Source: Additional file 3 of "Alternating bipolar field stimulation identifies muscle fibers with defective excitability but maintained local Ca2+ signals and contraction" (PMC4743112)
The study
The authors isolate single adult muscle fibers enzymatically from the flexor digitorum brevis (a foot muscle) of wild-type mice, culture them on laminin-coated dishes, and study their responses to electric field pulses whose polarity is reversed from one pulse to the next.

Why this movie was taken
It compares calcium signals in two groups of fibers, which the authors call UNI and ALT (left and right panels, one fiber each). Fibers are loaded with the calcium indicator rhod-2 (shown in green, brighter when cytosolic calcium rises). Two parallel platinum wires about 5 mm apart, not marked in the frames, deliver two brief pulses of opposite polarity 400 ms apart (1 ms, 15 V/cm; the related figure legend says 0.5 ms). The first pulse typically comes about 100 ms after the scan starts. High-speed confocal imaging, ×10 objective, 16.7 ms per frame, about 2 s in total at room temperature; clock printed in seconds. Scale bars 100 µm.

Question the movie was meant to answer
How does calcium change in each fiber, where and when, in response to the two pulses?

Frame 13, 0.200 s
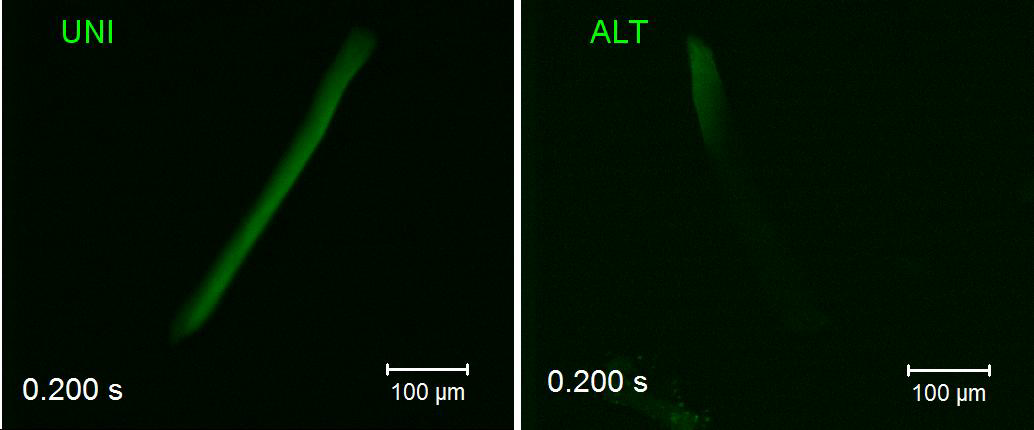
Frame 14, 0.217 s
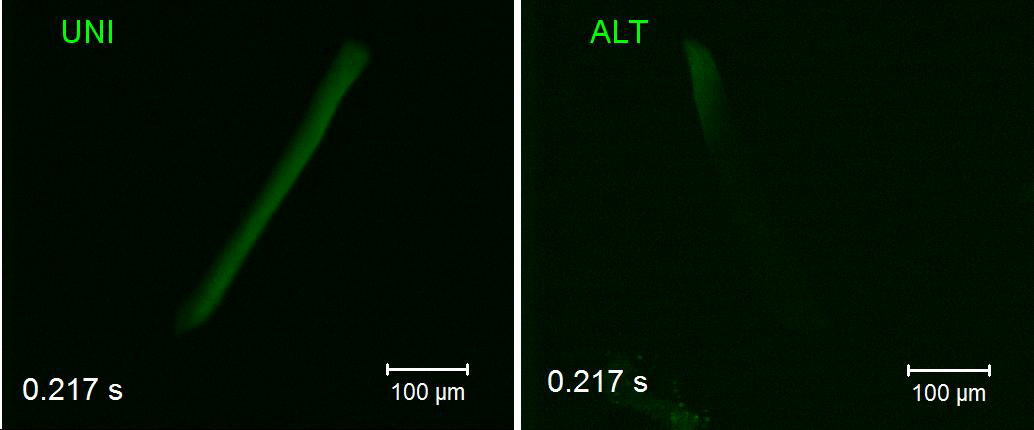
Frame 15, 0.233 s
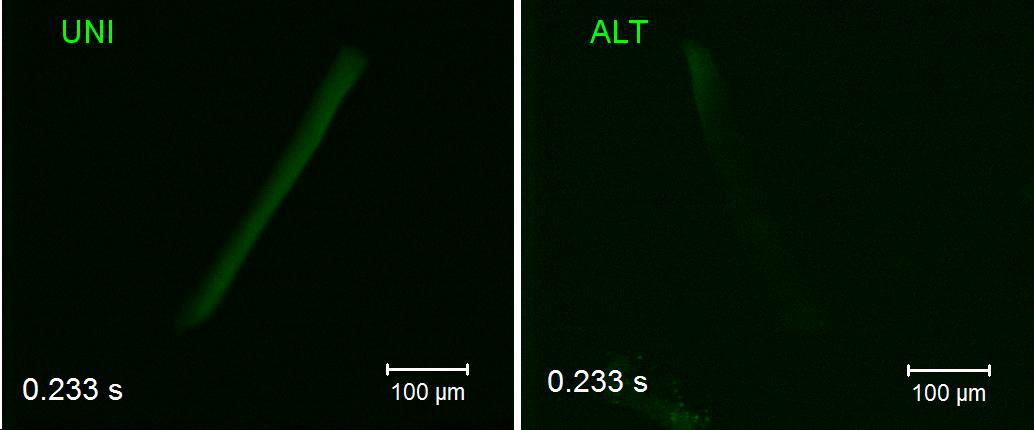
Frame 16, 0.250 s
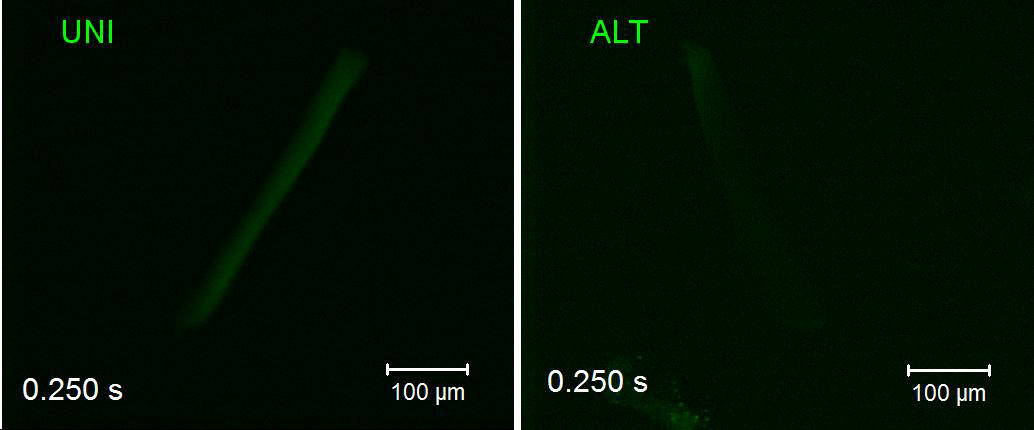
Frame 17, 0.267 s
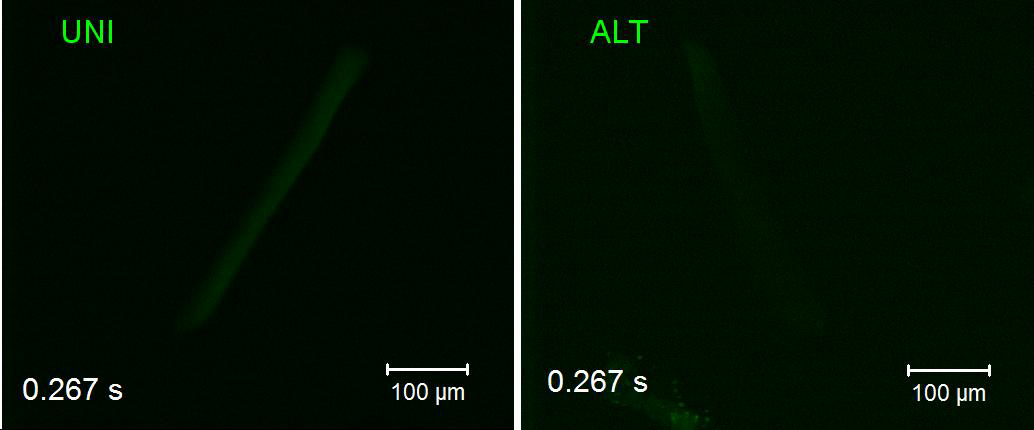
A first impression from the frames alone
One fiber releases calcium at one end per pulse, and the active end switches when polarity reverses. Seen: rhod-2 rises over roughly the outer third at one end at 0.200 s and over the opposite third at 0.600 s. The other end stays near rest in the following frame each time, so line-scan timing is not the cause. Established: a field depolarizes the cathode-facing end and hyperpolarizes the other, and Cav1.1 can open RyR1 without sodium channels. Inference: the fiber keeps its release machinery at both ends but lacks a propagating action potential, so calcium maps the imposed depolarization. A single-polarity test would score such a fiber simply as responsive. Why an untreated wild-type fiber does this is not shown.

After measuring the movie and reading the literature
Muscle fiber's active end switches with pulse polarity
In one isolated mouse muscle fiber each electric pulse releases calcium only near one end, and the opposite end responds to the next, reversed pulse; this is the effect the movie was made to show, and the paper already reports and explains it.

A healthy muscle fiber answers an electric pulse along its whole length because the pulse starts an action potential that sweeps the cell. The one ALT fiber in this movie does not. After pulse 1 calcium rises in roughly the upper third and nowhere else; after the reversed pulse 2 it rises in the lower third and nowhere else. The active end climbs about 30-35 units over a baseline SD of 0.1-0.3, while the far bins stay within 0.3 for three frames after pulse 1. No fiber pixel is saturated and no frame repeats. The UNI fiber, measured the same way, responds along its length; its upper end lags after pulse 2 and mostly catches up a frame later, as scan timing would give. The ALT silent end never does.

The companion calcium movies agree. Two of two fibers, one given tetrodotoxin and one deprived of sodium, show the same alternation, and both are uniform without the block. The transmitted-light movie agrees only partly, because the top of its ALT fiber moves after both pulses.

Two tests are missing: voltage across the silent region and a pair of same-polarity pulses. Electrode polarity is not marked in this movie. Against a pulse-order effect, figure fibers respond bottom first and this one top first; one bystander fiber appears to reverse its order between two runs, but its signals are weak, one region is contaminated, and its identity is inferred.

The first reader's mechanism, local release at the depolarized end without a propagating action potential, is well supported, mostly by the source's own experiments: graded responses, release under a focal cathode, no need for outside calcium, normal mean resting potential. Why an untreated fiber is inexcitable is not settled; the authors say channels other than sodium may contribute.

None of this is new. It is the title result of the paper, shown in Figs 1, 3, 4, 5, 7 and 8, and the proposed screening use is there too. A later paper with the same set-up builds on it. The supplement's images could not be opened, only its text.

A possible extra, a slanted calcium front whose leading flank swaps with polarity, did not survive well: it is robust in one of three fibers, fit-dependent in the untreated one, absent in the zero-sodium one, and the UNI control shows comparable offsets.

Verdict: observation confirmed, interpretation supported, novelty none.

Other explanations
1. Frame-scan timing: rejected, silent bins stay at baseline for three frames. Under 1 %.
2. Pulse order rather than polarity: Fig. 1b and Fig. 5e respond bottom first, this movie top first. In MOESM4 1 of 1 bystander fiber answers bottom-then-top in the pre-TTX run and top-then-bottom in the post-TTX run. Weak: post-TTX bottom +2.7 against SD 0.27, post-TTX top +2.6 against SD 0.57, pre-TTX top contaminated by another fiber, identity inferred, and TTX differs. Fig. 8e alternation in a train fits order equally well. Same-polarity pair missing. About 3 %.
3. Depolarized fiber with inactivated sodium channels: group means -59.2 vs -62.7 mV, not significant; this fiber was not measured. About 10 % as the cause of inexcitability.
4. End damage: the ALT fiber in MOESM2 has a dark banded upper end, though both ends release and drug-converted fibers do the same. About 5 %.
5. Calcium entry by electroporation: against, calcium removal had no effect (data not shown). About 1 %.

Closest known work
PMC4743112 (source, opened): same phenomenon and same explanation; nothing left as new in the finding.
PMC5557004 (opened by keyword): same stimulation set-up, cites cathode-end depolarization and anode-end hyperpolarization, and screens fibers with alternating polarity; differs in studying delayed and biphasic propagated transients under high glucose.
Cited by the source but not found or opened: refs 73 and 85 for similar TTX responses in whole muscle and skinned fibers, ref 46 for Foxo1 and more ALT fibers.

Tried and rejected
The flank-swap idea was tested again with a UNI control, a second centre-line fit and an almost unclipped zero-sodium mask; it held in only 1 of 3 fibers and was cut back. Checks failed for the ALT fiber (wrong object, then a slicing error); only a check is used for its profile. MOESM2 motion was a coarse frame difference and did not give a clean end switch. Searches gave nothing closer than the source.

